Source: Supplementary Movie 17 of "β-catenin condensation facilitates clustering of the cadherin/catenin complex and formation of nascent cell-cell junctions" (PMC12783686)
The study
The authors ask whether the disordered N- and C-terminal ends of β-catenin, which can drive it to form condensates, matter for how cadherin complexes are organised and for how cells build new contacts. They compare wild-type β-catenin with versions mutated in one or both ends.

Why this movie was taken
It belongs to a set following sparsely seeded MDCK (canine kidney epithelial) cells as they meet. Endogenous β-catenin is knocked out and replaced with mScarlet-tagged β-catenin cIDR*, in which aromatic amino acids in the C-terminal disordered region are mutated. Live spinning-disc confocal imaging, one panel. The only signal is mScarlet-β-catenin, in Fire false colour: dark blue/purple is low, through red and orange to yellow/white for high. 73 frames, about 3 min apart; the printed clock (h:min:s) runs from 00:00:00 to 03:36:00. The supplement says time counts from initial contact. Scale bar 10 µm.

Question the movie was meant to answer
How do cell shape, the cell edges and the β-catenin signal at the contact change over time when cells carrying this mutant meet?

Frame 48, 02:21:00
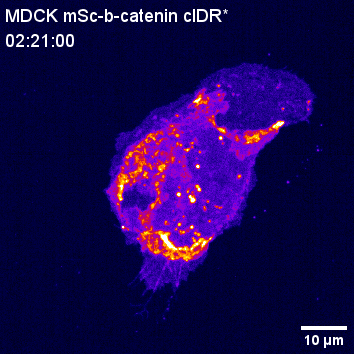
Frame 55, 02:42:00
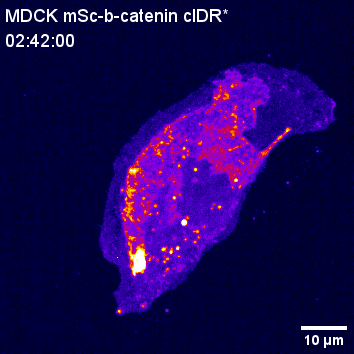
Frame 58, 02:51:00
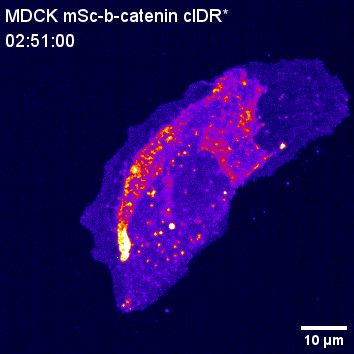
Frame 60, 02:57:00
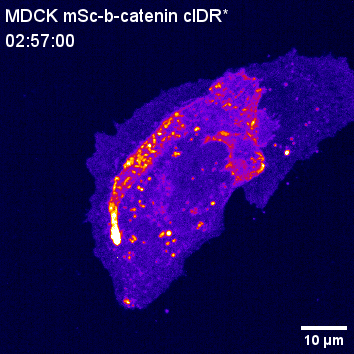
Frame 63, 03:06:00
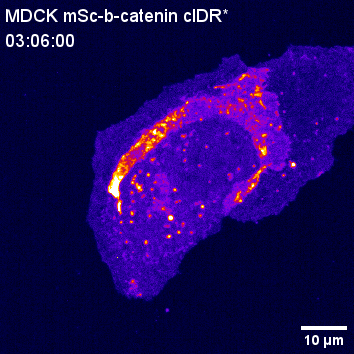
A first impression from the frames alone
The mutant thought to condense less forms the densest, longest-lived β-catenin structure, and it deforms without detaching. Seen: after the lower lamella detaches near 02:21, a bright cup compacts into a clump about 7 µm wide (02:27), then a saturated body, which stretches, necks, bunches and becomes a spindle while staying joined to the beaded border for about an hour. Inference: it could be cadherin-catenin packed under tension, folded double membrane, or a condensate-like assembly driven by the intact N-terminal region or by cadherin/α-catenin multivalency. Such material strongly concentrated in a cIDR* cell is not predicted by a simple loss of condensation. Saturation hides the real concentration, and one marker cannot separate membrane amount from density per membrane.

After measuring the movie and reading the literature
Bright junction-edge clump also appears with normal β-catenin
When two cells carrying a condensation-weakened β-catenin pulled in their shared lower edge, the protein packed into a bright clump that lasted about an hour, but one of two normal-protein movies also shows a bright patch of similar total area at the edge of the contact, so the clump cannot be called peculiar to the mutant.

What decides the mechanism could not be tested: there is no membrane dye, no actin or cadherin channel, and the display clips. What can be said is about presence and shape.

As two MDCK cells rescued with cIDR* β-catenin re-arrange, the lamella under the lower end of their contact pulls in at 02:18-02:21, leaving thin retraction fibres. The beaded overlap there becomes a cup and then a clump: 4.9 µm² at 02:21, 19.1 µm² at 02:27, 19.5 µm² at 02:30. It stays joined to the flank border, necks, stretches to about 9×1.5 µm and is gone at threshold by 03:30; late on, its tail frays into dots. The first reader's description is mostly right. It is one event, in 1 of 3 cIDR* movies opened.

The mutant-specific reading does not hold. In 1 of 2 wild-type movies (Movie 11) a bright patch sits at the free end of the contact, tracked for about 96 minutes and reaching 25.5 µm² at the same threshold, or 29.5-34.4 against 17.3-20.1 µm² at four times cytosol. Some of this is attached linear junction; before merging, at frame 34, the wild-type patch is 17.4 µm² and narrower. The mutant also stays above 10 µm² for 11 frames without a break, against 6 in wild type. So the wild type is comparable, not clearly greater, and neither 'densest' nor 'longest-lived' is established. The single nIDR* movie has no large patch; two further mutant movies were not opened.

Between 02:09 and 02:30 the bright-region area in a fixed box falls from 132 to 86 µm², the very bright area rises from 5 to 23 µm², and integrated excess starts at 83 and ends at 84, with swings between 75 and 94. I infer that existing contact material is gathered as the lamella retracts, by packing, membrane folding or both. Recruitment remains possible: clipping hides gains, and in wild type the local signal rises 79→123 as the patch grows, with a compaction-like step only later. A shared mechanism is therefore untested. Stretching and fraying do not suggest a liquid droplet but do not exclude a solid-like condensate.

The paper does not describe the clump: Fig. 6E stops at 1:57. Nor is it contradicted, since its claim concerns submicron clusters in nascent contacts, a minority of cIDR* contacts still cluster, and other clustering mechanisms are allowed.

The nearest paper I opened reports E-cadherin enrichment on the stretched side of doublet junctions; classic MDCK plaque papers could not be opened. I score this as a margin plaque of a known kind.

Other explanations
1. Membrane folding or overlap thickness only, constant β-catenin per membrane. A variant of the leading account, untested without a membrane dye; about even odds that it contributes most. In stretched S180 doublets a membrane marker did not build up (PMC6481720), but that is stretch, not retraction.
2. Tension-driven new recruitment of cadherin-catenin (about 20%). For: published rise of about 34% on the stretched side; rise in wild-type local signal. Against: mutant box excess no higher at frame 51 than at 44, subject to clipping.
3. Residual condensation through the intact N-terminal region or partners (about 12%). For: compact body; longest unbroken run above 10 µm² is in the mutant. Against: necks, stretches and frays rather than rounding, which does not exclude a solid-like condensate.
4. Mutant-specific compensatory assembly (about 5%). Against: a comparable wild-type patch exists. Only 2 wild-type movies, so a difference in frequency, compactness or persistence is not excluded.
5. Vesicle cluster or debris (about 3%). Against: continuous with the border and emerges from the beaded contact.
Display artefact: excluded for existence, but clipping hides the peak value.

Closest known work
Nearest opened: PMC6481720 (passages). Same: E-cadherin enriched at one side of a two-cell junction (about 34% on the stretched side). Different: imposed stretch, S180 cells, modest gain, no compact clump after retraction. Left as new: a micrometre-scale margin clump of cIDR* β-catenin formed during a retraction, seen once.
PMC12783686 (source, opened): same movie; reports failed linearization and reduced submicron clustering, not this clump.
PMC3055898 (opened by keyword): MDCK de novo adhesion; the passage returned was its reference list, citing Adams et al. 1998; no test of plaques.
Leads only, not available: Adams et al. 1998 (tried PMC2132880) and Yamada & Nelson 2007 (tried PMC2064362). From memory these describe E-cadherin plaques or accumulation at edges of MDCK contacts; unverified here.

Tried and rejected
Ranking peak density: impossible, both movies clip. 'Mutant longest-lived': ambiguous, tracked life favours wild type, unbroken time above 10 µm² favours the mutant. Compaction as a common mechanism: fits the mutant start and end values, not the wild-type rise of frames 28-34. Cytosol normalisation: the median includes overlap regions, so 3-5× ratios are approximate; the mutant median was 34 before contact and about 51 at the clump. Frame-repeat, splice, background and focus checks: normal. Positive control: the area measure finds the visible wild-type patch. In Movies 14, 16 and 18 no large patch was found, but display scales are unknown and Movie 16 is dim, so absence is weak. Movies 12 and 13 not opened (five-movie limit), so IDRs* is untested. Literature searches gave no direct match.

